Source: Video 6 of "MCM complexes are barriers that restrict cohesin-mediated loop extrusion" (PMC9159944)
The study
The authors ask whether MCM, the replicative helicase complex loaded on DNA before replication, affects cohesin and genome folding, using mouse zygotes, human HCT116 cells, simulations and purified proteins.

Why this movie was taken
It belongs to the single-molecule assay with purified proteins; there are no cells. A 21 kb linear DNA carrying one yeast origin (ARS1, about 5.3 kb along the DNA) is tethered to a slide at both ends. Budding yeast MCM is loaded with ORC, Cdc6 and Cdt1, then human cohesin (STAG1, SCC1-Halo) is added. A high-salt wash removes free protein and loading factors. Imaging is by TIRF at 0.5 M NaCl, without buffer flow. Four panels, left to right: DNA (blue, SYTOX Orange, stained after the imaging), MCM (magenta, LD655 dye on Mcm6), cohesin (green, Janelia Fluor dye on SCC1) and merge. About 6 frames per second; clock in seconds at top left, to about 215 s. No scale bar. The dyes can bleach.

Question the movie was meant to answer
How does cohesin move along DNA that carries an origin-bound MCM, and where does it go relative to the MCM?

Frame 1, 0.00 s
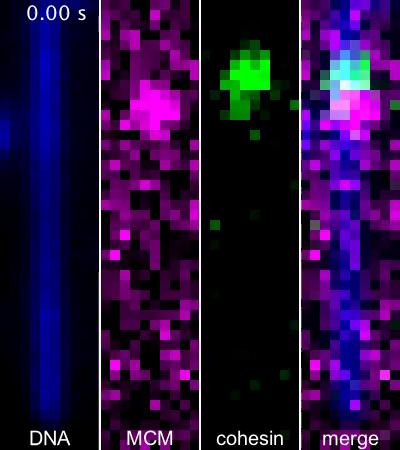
This is a minimal chromosome fragment: one 21 kb DNA held at both ends, an MCM at its origin and a cohesin that can travel along it. In cells, ORC, Cdc6 and Cdt1 load MCM as a double hexamer encircling duplex DNA, inactive until replication begins. Cohesin is a much larger ring of SMC1, SMC3 and SCC1, here with STAG1, that can entrap DNA. From other work, both proteins survive high salt when DNA passes through them, whereas loosely bound protein washes off, so the complexes here are probably encircling DNA. With no flow, cohesin should slide by thermal diffusion rather than be pushed. The test is whether it passes MCM or is turned back.

At the start, MCM occupies one site roughly a quarter of the way along the DNA, as expected for ARS1 at 5.3 kb. Cohesin lies on the short arm, between MCM and the nearer tether, its signal centred perhaps 1–2 kb from MCM. A weaker part of the signal reaches MCM, which could reflect movement during the exposure or simply optical blur, so contact cannot be judged. The long arm carries no clear cohesin. One frame cannot yet show whether cohesin is mobile, or how many molecules each spot contains.

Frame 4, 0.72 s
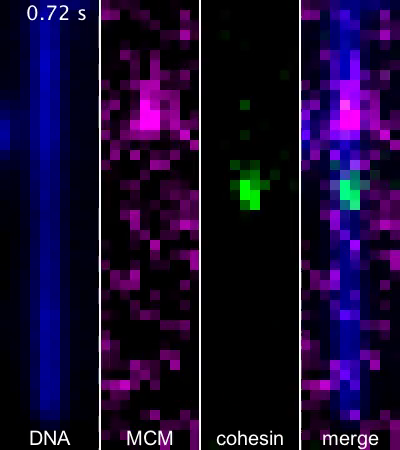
Cohesin is mobile, and it has apparently crossed the MCM. It stays on the short arm through 0.36 s, its signal still stretching to the origin, but by 0.72 s it lies on the long arm, roughly 4 kb beyond MCM. MCM has not moved, so cohesin did not push it along. The crossing itself is not resolved, so how often cohesin met MCM before getting past is unknown.

A shift of about 6 kb in under 0.4 s fits thermal sliding. Loop extrusion, which needs ATP, is known from other work to run nearer 1 kb per second. The passage is informative about size: in earlier single-molecule work, DNA-bound cohesin slid past proteins smaller than about 11 nm but not past obstacles larger than about 21 nm, as if its ring were only partly open (PMC5167347). A double hexamer, about 15 nm wide, falls between these limits, so it could be passed rarely or easily. Release and rebinding is less likely in 0.5 M salt, and a second cohesin replacing the first is unlikely with free protein washed away. One passage shows that MCM is not an absolute block, but it could still be a partial barrier.

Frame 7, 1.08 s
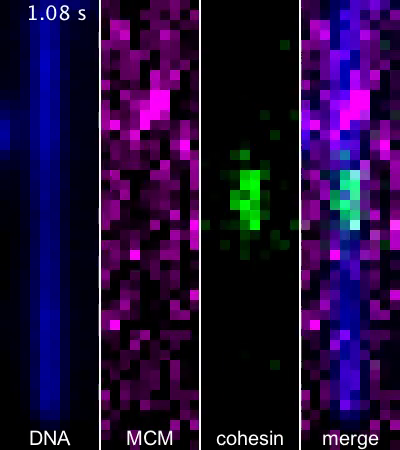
Cohesin stays on the long arm, still about 4–5 kb beyond MCM, so the apparent passage was not undone within the next 0.36 s. Its average position has hardly changed, but its signal now stretches over about 3 kb of DNA, roughly twice as far as before, without a matching increase in width. That is what a ring sliding back and forth during one exposure would produce, and thermal sliding has no preferred direction, so a fast-moving cohesin can show little net displacement. Two cohesins close together could look similar, and bending of the DNA may contribute, though MCM on the same DNA is not stretched as far.

MCM remains at the origin, as expected if the double hexamer is held there or slides much more slowly than cohesin. Cohesin does not reach MCM in this frame, so this interval adds no evidence on whether MCM obstructs it.

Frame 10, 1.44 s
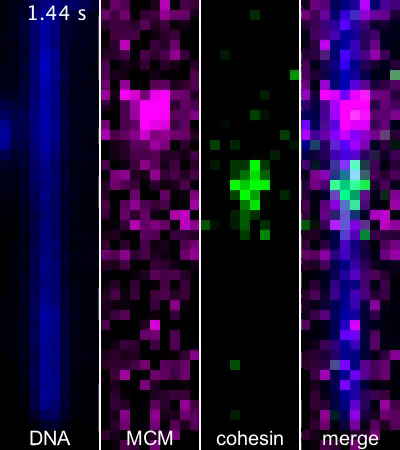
Cohesin remains on the long arm and, at most, drifts slightly back toward the origin. Its signal now centres about 3.5–4 kb beyond MCM, a shift of less than 1 kb, which is close to what photon noise and blur could produce. The bright part is a little more compact, with a faint tail pointing away from MCM, so cohesin probably covered less DNA during this exposure. That is compatible with one sliding ring, but does not exclude two.

After the roughly 6 kb shift, two intervals with little net movement argue against steady one-way travel. Thermal sliding gives such uneven steps, although three intervals are too few to estimate a diffusion rate.

MCM stays at the origin. Its signal looks stronger and rounder, but with free MCM washed away this is more likely dye or DNA fluctuation than new loading. A clear gap separates the two proteins, so cohesin's slow spell here cannot be attributed to MCM blocking it.

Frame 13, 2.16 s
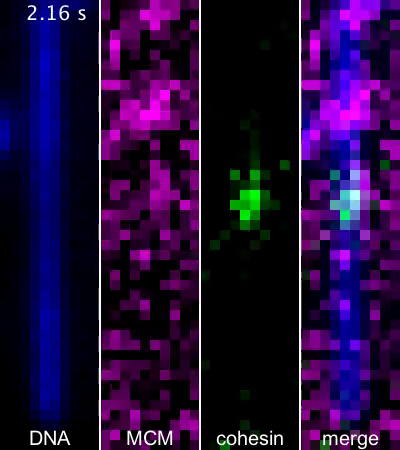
Cohesin makes a long excursion down the free arm and comes back, the clearest sign so far of thermal sliding. By 1.80 s it lies roughly 10–11 kb beyond MCM, leaving its earlier position empty, and by 2.16 s it is back about 4.5–5 kb from MCM. Two steps of about 6–7 kb in opposite directions, 0.36 s apart and without flow, are hard to explain by directed travel. No labelled obstacle lies where it reversed, and its signal stayed short of the far tether, so nothing visible turned it back.

During the excursion its signal is a narrow streak about 4 kb long, as expected from movement during the exposure. Two independently sliding cohesins would probably have separated, so this favours one complex. My earlier "slow spell" claimed too much, since such round trips could be missed between frames.

MCM stays at the origin, its signal weaker again, which supports fluctuation rather than new loading. Only a very faint cohesin tail points toward MCM, so no new encounter is clear.

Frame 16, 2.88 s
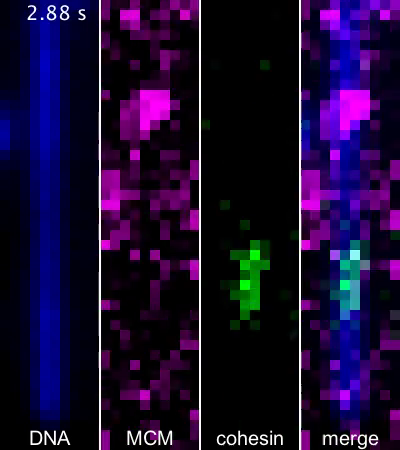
Cohesin runs down the long arm a second time, which fits continued thermal sliding. From about 4.5–5 kb beyond MCM it reaches roughly 11 kb by 2.52 s, then comes partway back to about 8.5–9 kb by 2.88 s. Nothing is left at its earlier position, so one complex still fits best. Its signal is again drawn out over about 4 kb along the DNA, as expected if the ring moves during the exposure.

Taken together, the steps so far suggest a diffusion coefficient of tens of kb² per second, a very rough figure from few steps. At that rate, cohesin would need several seconds to explore the long arm.

MCM stays at the origin, and cohesin is not seen to meet it. Cohesin has been on the long arm in every frame seen since the apparent crossing, but this arm is about three-quarters of the DNA, so roughly two seconds there says little about whether MCM is a barrier.

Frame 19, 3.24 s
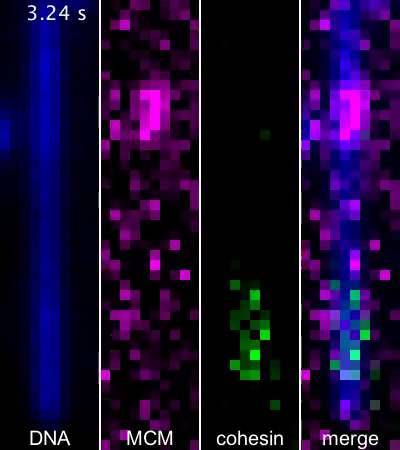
Cohesin slides back toward the far tether, its third outward move on the long arm, from about 8.5–9 kb beyond MCM to about 11 kb. This step of roughly 2.5 kb is modest beside the earlier ones and fits the same thermal diffusion. Its signal now spreads over about 5 kb and breaks into dim patches, with the leading edge about 2 kb short of the DNA end. A ring sweeping a longer stretch during one exposure would spread its photons this thinly. At the diffusion rate suggested earlier, a few kilobases of movement per exposure is expected. The patches are probably photon noise, so they are weak grounds for counting several cohesins, and one dim frame does not establish bleaching.

MCM stays at the origin, its signal only slightly reshaped. Cohesin is now far from it, so this interval tests the free DNA rather than the barrier. The far tether could soon turn cohesin back, but no contact with it is visible yet.

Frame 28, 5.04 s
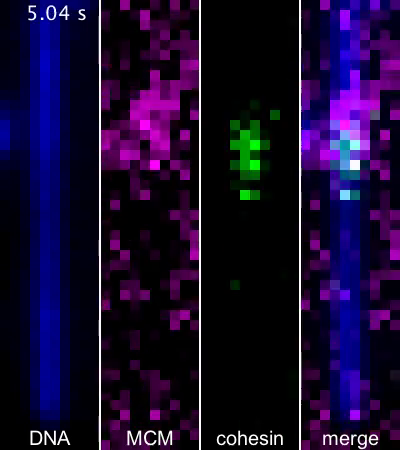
Cohesin explores nearly the whole long arm and comes back to the origin, its first probable approach to MCM since the apparent crossing. From about 11 kb beyond MCM it moves inward to roughly 7.5 kb by 3.96 s, then out to about 12.5–13 kb at 4.32 s, its farthest point so far. Its leading edge stays about 1.5 kb short of the DNA end, so the reversal need not involve the tether. It then moves back to about 10 kb and, by 5.04 s, to about 2 kb from MCM. That last step, about 8 kb in 0.36 s, is large but still plausible at the diffusion rate suggested earlier.

Cohesin's signal now overlaps MCM's, though motion and optical blur prevent any claim of contact. MCM's signal is more diffuse and extends toward cohesin, but it is noisy, so one frame does not show MCM being displaced. Cohesin remains centred on the long arm; whether it passes or turns back is the next informative event.

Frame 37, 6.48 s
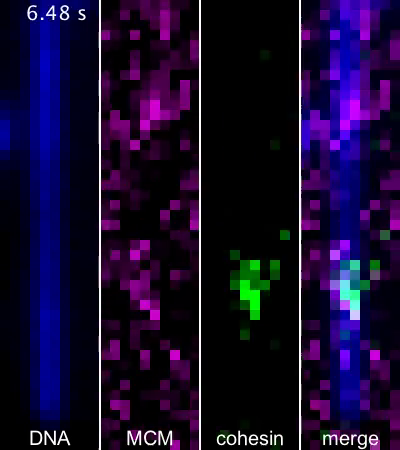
Cohesin crosses the MCM twice more, once in each direction, so passage is repeatable and reversible. It is still about 2.5–3 kb out on the long arm at 5.40 s, but by 5.76 s it lies about 2–2.5 kb past MCM on the short arm. At 6.12 s its signal coincides with MCM's, and by 6.48 s it is about 9 kb down the long arm. MCM stays at the origin, which argues against its having been displaced at 5.04 s.

On meeting MCM, cohesin's signal is unusually compact and bright, as if it barely moved during that exposure. It may have been held there briefly, since a barrier that slows sliding but yields would do this, but one frame could also be chance. Optical blur hides which side it was on. The ring probably swung over the double hexamer while still encircling DNA, though the crossings themselves are unresolved and failed attempts could have been missed.

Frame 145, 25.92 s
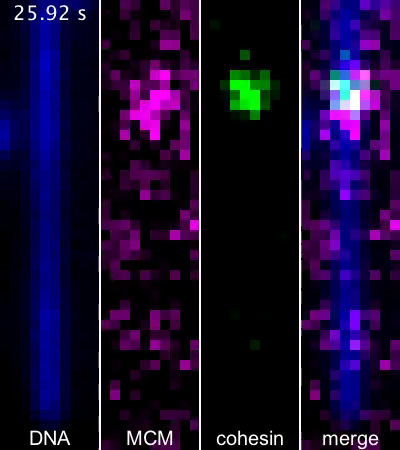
Cohesin passes back and forth over the MCM again and again, so MCM is a readily passable obstacle during these 19 s. From 9 kb down the long arm cohesin first slides to about 14 kb, then inward, overlaps MCM at 9.72 s and is about 3.5 kb beyond it on the short arm by 10.08 s. It stays on that side until 14.76 s, apart from overlapping MCM at 11.52 s. It then leaves for the long arm and returns five times: out at 15.12, 17.28, 18.72, 20.88 and 23.76 s, back at 15.84, 18.36, 19.08, 22.32 and 25.20 s. At 25.92 s it overlaps MCM, slightly on the tether side.

That is eleven side changes, none with the passage itself resolved. A ring that ignored MCM would switch at a similar rate or somewhat less often, so nothing here shows MCM holding cohesin on one side. Cohesin is on the short arm in about half the views, although that arm is only a quarter of the DNA, and most of its trips out stay within 5 kb of MCM. A weak tendency to linger near MCM could do this, but so could chance over so short a time.

MCM remains at the origin, undisplaced by all these passages.

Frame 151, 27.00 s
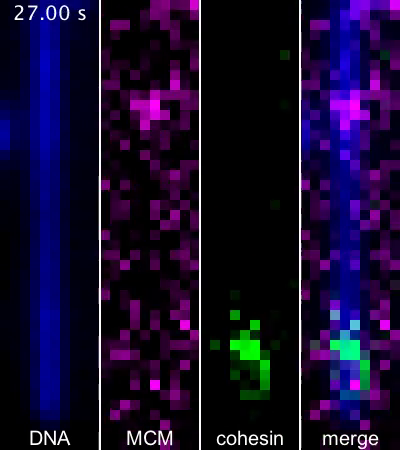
Cohesin turns back from the MCM and then, after moving toward the near tether, escapes to the far end of the long arm. From its overlap with MCM it backs off to about 2 kb on the tether side at 26.28 s and 3–3.5 kb at 26.64 s, which could be a failed passage or simply a thermal reversal. By 27.00 s it is about 12–12.5 kb beyond MCM, with nothing left on the short arm. MCM stays at the origin, dimmer but not displaced, so it was passed once more.

That shift of roughly 16 kb in 0.36 s is the largest yet, and about three times the typical step expected from my rough diffusion estimate. Thermal sliding could produce it rarely, or the estimate is low; release and recapture is unlikely in high salt but not excluded.

Cohesin moved only 1–1.5 kb per view on the short arm, yet spreads over 4–5 kb here. Slower sliding is not needed to explain this: that arm is only about 5 kb long, so a fast ring bounded by the tether would show small net steps there.

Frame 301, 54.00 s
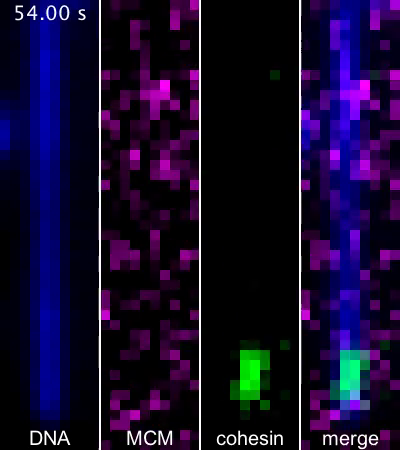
Cohesin spends most of this interval on the long arm but still gets past MCM and back, so the obstacle remains passable. From the far end it comes within about 1–2 kb of MCM at 28.8–29.2 s and moves away. At 34.92 s it is about 2 kb beyond MCM on the short arm and by 35.28 s back on the long arm. It crosses again by 37.44 s, to nearly 3 kb on the tether side, and returns by 38.16 s. At 50.40 s its signal is smeared from about 4 kb on one side of MCM to 5 kb on the other, as expected if one ring crossed within a single exposure.

Clear short-arm views are now only about one in twenty-five, against a quarter expected if MCM had no effect. That hints at hindrance, but is weak evidence, because cohesin also lingered near the far end from about 41.8 to 45.4 s. It is again near there, about 13.5–14 kb beyond MCM, at 54.00 s.

MCM's signal falls to about half at about 52 s while cohesin's brightness does not change. One of two dyes bleaching would do this and would fit a double hexamer; loss of one hexamer is also possible. What remains stays at the origin.

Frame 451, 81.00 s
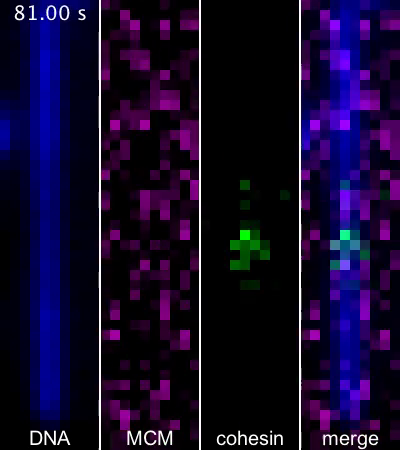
Cohesin reaches MCM from the long arm and crosses it once more, then is seen only on the long arm. It slides around the outer arm, then at 60.48 s its compact signal lies directly over MCM before returning to about 4.5 kb. At 64.80 s it is centred about 1 kb on the tether side of MCM, and by 65.16 s it is back about 4 kb down the long arm. Over the following 16 s it comes within about 1–1.5 kb of MCM at 75.60, 77.40 and 79.20 s and is back on the long arm each time, ending about 7–7.5 kb away. Three returns without passage are suggestive of a barrier but too few to show that it has strengthened.

Cohesin's signal spreads over about 4 kb near the far end at 72.00 and 76.32 s, so sliding is not generally slow there. At 67.68 s it splits into two patches about 5 kb apart, which one fast ring or two cohesins could produce; later views do not show a lasting separation.

MCM remains at about half its earlier brightness. It is hard to see at 63.00 s but recurs at the origin, so that single view is fluctuation, whereas the lower level is lasting.

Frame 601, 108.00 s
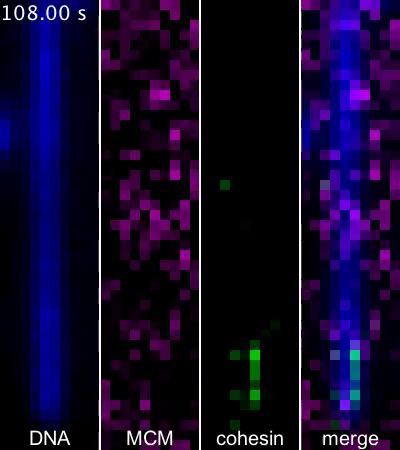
Cohesin repeatedly comes up to the long-arm side of MCM without being seen to cross, the first strong sign that MCM now blocks its sliding. Between 86.40 and 86.76 s it slides about 12 kb inward, then stays mostly within 5 kb of MCM until about 91 s, coming to about 1 kb or less at 86.76, 88.20 and 90.72 s. It does so again at 92.52 and 104.40 s and ends about 14 kb out. Contact is unresolved, and crossings within one 0.36 s step could be missed, but no view in this interval places cohesin on the short arm.

The last short-arm sighting was at 64.80 s, about 43 s ago. A ring sliding this fast past an unobstructed origin should have visited the short arm several times, so a change in MCM, in cohesin or in how they meet is likely; the movie does not show which.

At about 96.5 s cohesin's brightness drops abruptly to roughly half and stays low wherever it moves. Bleaching of one of two dyes fits, which implies two SCC1 molecules in the spot, as if two cohesins had travelled together. Departure of one cohesin, or a dye entering a dimmer state, is also possible. MCM is faint but stays at the origin.

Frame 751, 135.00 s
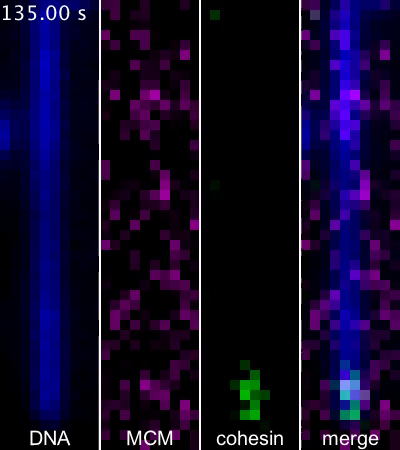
Cohesin is turned back from MCM again and again, so MCM now acts as an effective barrier on the long-arm side. Cohesin comes within about 1 kb of it on nine separate occasions, beginning at 108.36 and 113.04 s, several times at 120–122 s and again between 127 and 131 s. After each it is next found on the long arm. It also roams the whole of that arm, and ends about 15 kb out, against the far tether. Contact with MCM is not resolved and a crossing that reversed within a step could be missed, but about 70 s without a short-arm sighting is much longer than free passage would allow at this sliding speed.

At the far end cohesin stays on the DNA, as expected of a ring that the surface-anchored end prevents from slipping off. Its compact signal there may reflect confinement by the tether. Cohesin's brightness fluctuates with motion but stays near half the level before 96.5 s, so a lasting loss of label or of one cohesin remains the better explanation. Cohesin is still fast with that smaller signal. MCM fades and brightens around its reduced level, but stays at the origin and is not pushed by these visits.

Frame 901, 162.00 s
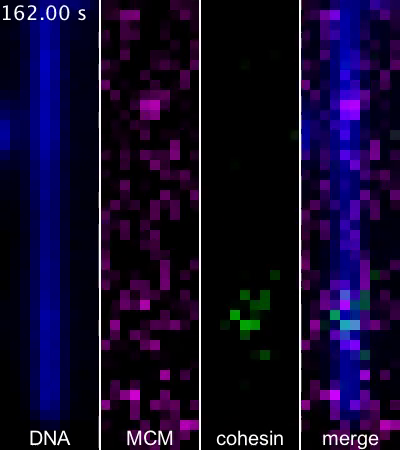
Cohesin makes two groups of close approaches to MCM from the long arm and is found back on the long arm after each, as expected if MCM turns back a sliding ring. It roams the outer arm until about 147 s, then by 148.68–149.04 s is centred only 0.5–1 kb beyond MCM, the two signals overlapping. It slides out to 8 kb and is back near MCM at 149.76 and 151.20 s. It approaches again at 157.68–158.04 s, bright and compact, then reaches about 14.5 kb and ends near 11 kb. Contact is unresolved, and brief crossings could be missed, but cohesin has now gone about 97 s without a clear short-arm sighting.

At 153.00 s its signal forms two dim patches, about 2 and 7 kb beyond MCM, yet it later becomes one bright spot. One fast ring sharing its photons between two places explains this best, though two cohesins are not excluded. The compact spot could mean MCM limits or briefly holds cohesin, but similar compactness at the far end makes this tentative. MCM flickers around its reduced level but remains at the origin, apparently not pushed by these approaches.

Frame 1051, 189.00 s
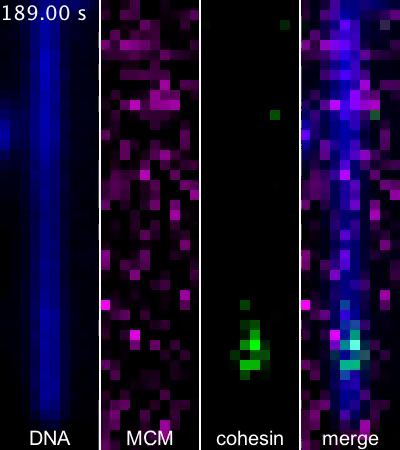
Cohesin keeps shuttling between the far part of the long arm and MCM, still with no clear crossing, so the block persists. It comes within about 1 kb of MCM on five occasions, at 170.28, 172.08, 179.28–179.64, 182.88–183.24 and 187.92 s, and slides back down the long arm after each, at times reaching 13–15 kb within one or two views. Sliding itself is therefore still fast; what is missing is passage. Contact is unresolved and brief crossings between views could be missed.

At 184.32 s its signal splits into a dim patch overlapping MCM and a larger one about 9 kb down the long arm, with almost nothing between. One fast ring could have met MCM and slid away within the exposure, though so empty a gap leaves two cohesins possible. The faint patch cannot show which side of MCM it occupied. By 189.00 s a single bright signal remains, about 12 kb out, which favours one complex.

MCM's faint, fluctuating signal recurs at the origin, with no sign of displacement.

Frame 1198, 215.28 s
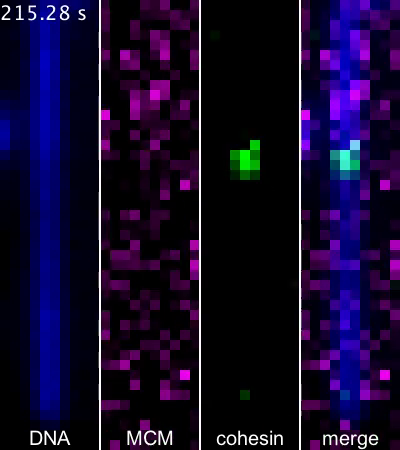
Cohesin meets MCM several more times and is always found back on the long arm, so over this last interval MCM still acts as a strong barrier. From 12 kb beyond MCM it reaches the origin by 193.32 s, where the two signals overlap, slides to 13 kb, and is back at 194.40 s; it approaches again at 201.24, 207.72 and 214.92 s. At 207.72 s, with most signal just on the long-arm side, a faint second patch appears about 2.5 kb away on the short arm, and traces remain there at 208.08 s. This may be a brief crossing or noise; by 208.44 s only the long-arm spot is left.

MCM shines strongly at 198.00 s, but only briefly; its average stays near half the level before 52 s, so a permanent dye or subunit loss then still fits. The encounters did not evict or push it.

Cohesin splits into patches about 9 kb apart at 202.32 s and 3 kb apart at 206.64 s, then blurs over 5 kb before ending as one compact spot 3 kb from MCM. One fast ring remains the simpler reading.

Cohesin changed sides 21 times by 65.16 s but never clearly in the following 150 s, despite about 31 approaches to within roughly 1 kb.

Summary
Cohesin, a DNA-entrapping ring, slides along a tethered DNA on which MCM, probably a double hexamer around the duplex, stays at its origin. Without flow, cohesin's back-and-forth steps, typically about 4 kb in 0.36 s, fit thermal diffusion of some tens of kb² per second, and its persistence in high salt suggests that it encircles the DNA.

Cohesin's traffic past MCM has two phases. Until about 65 s it changes sides repeatedly: 15 times by 27.00 s, then round trips to the short arm at 34.92, 37.44 and 64.80 s, 21 changes in all. For the remaining 150 s it roams the long arm and comes within about 1 kb of MCM some 31 times, yet is found on the long arm after each. One faint, brief short-arm signal at 207.72–208.08 s is the only possible exception. MCM is never visibly pushed or evicted.

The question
Cohesin moves by diffusive sliding and meets a stationary MCM that is passable at first and a strong barrier later. Until 65 s, side changes are about as frequent as free sliding would give; a DNA without MCM from the same series crossed the same point about 20 times in 65 s and 76 times in the next 151 s. The late absence of crossings is therefore not explained by slow sliding or chance at a constant rate, and it resembles another DNA in the series, at the same salt, on which cohesin was never seen to pass MCM. Individual crossings are unresolved, and a round trip within one 0.36 s interval would be missed. One DNA cannot give a general passage probability. From other work, cohesin on DNA passes proteins smaller than about 11 nm but not obstacles larger than about 21 nm (PMC5167347), so an MCM about 15 nm wide may lie near the limit.

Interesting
1. Passage stops after 65 s while sliding remains fast. Cohesin or MCM may have changed state, for example in how widely the ring opens or how MCM sits on DNA. Confidence is high that the behaviour changed, low for the cause. Aligning many DNAs to their last passage, with labels reporting ring opening and MCM number, would test this.

2. MCM's brightness halves at about 52 s and stays low. This fits two dyes in a double hexamer with one bleaching, but loss of one hexamer is possible, since salt-stable single hexamers are also known (PMC7998030). Cohesin still crossed at 64.80 s, and the strong block came later, so the dimming does not mark the change itself. Dye counting with both hexamers labelled would decide.

3. Cohesin's brightness halves at about 96.5 s without recovering its earlier level. Two SCC1 dyes, hence perhaps two cohesins travelling together, would explain this; departure of one cohesin or a dimmer dye state are alternatives. The signal still splits into patches 3–9 kb apart afterwards (153.00, 184.32, 202.32 and 206.64 s), then becomes one spot, which one fast ring can produce. Shorter exposures, bleaching-step counts and two-colour cohesin would decide.

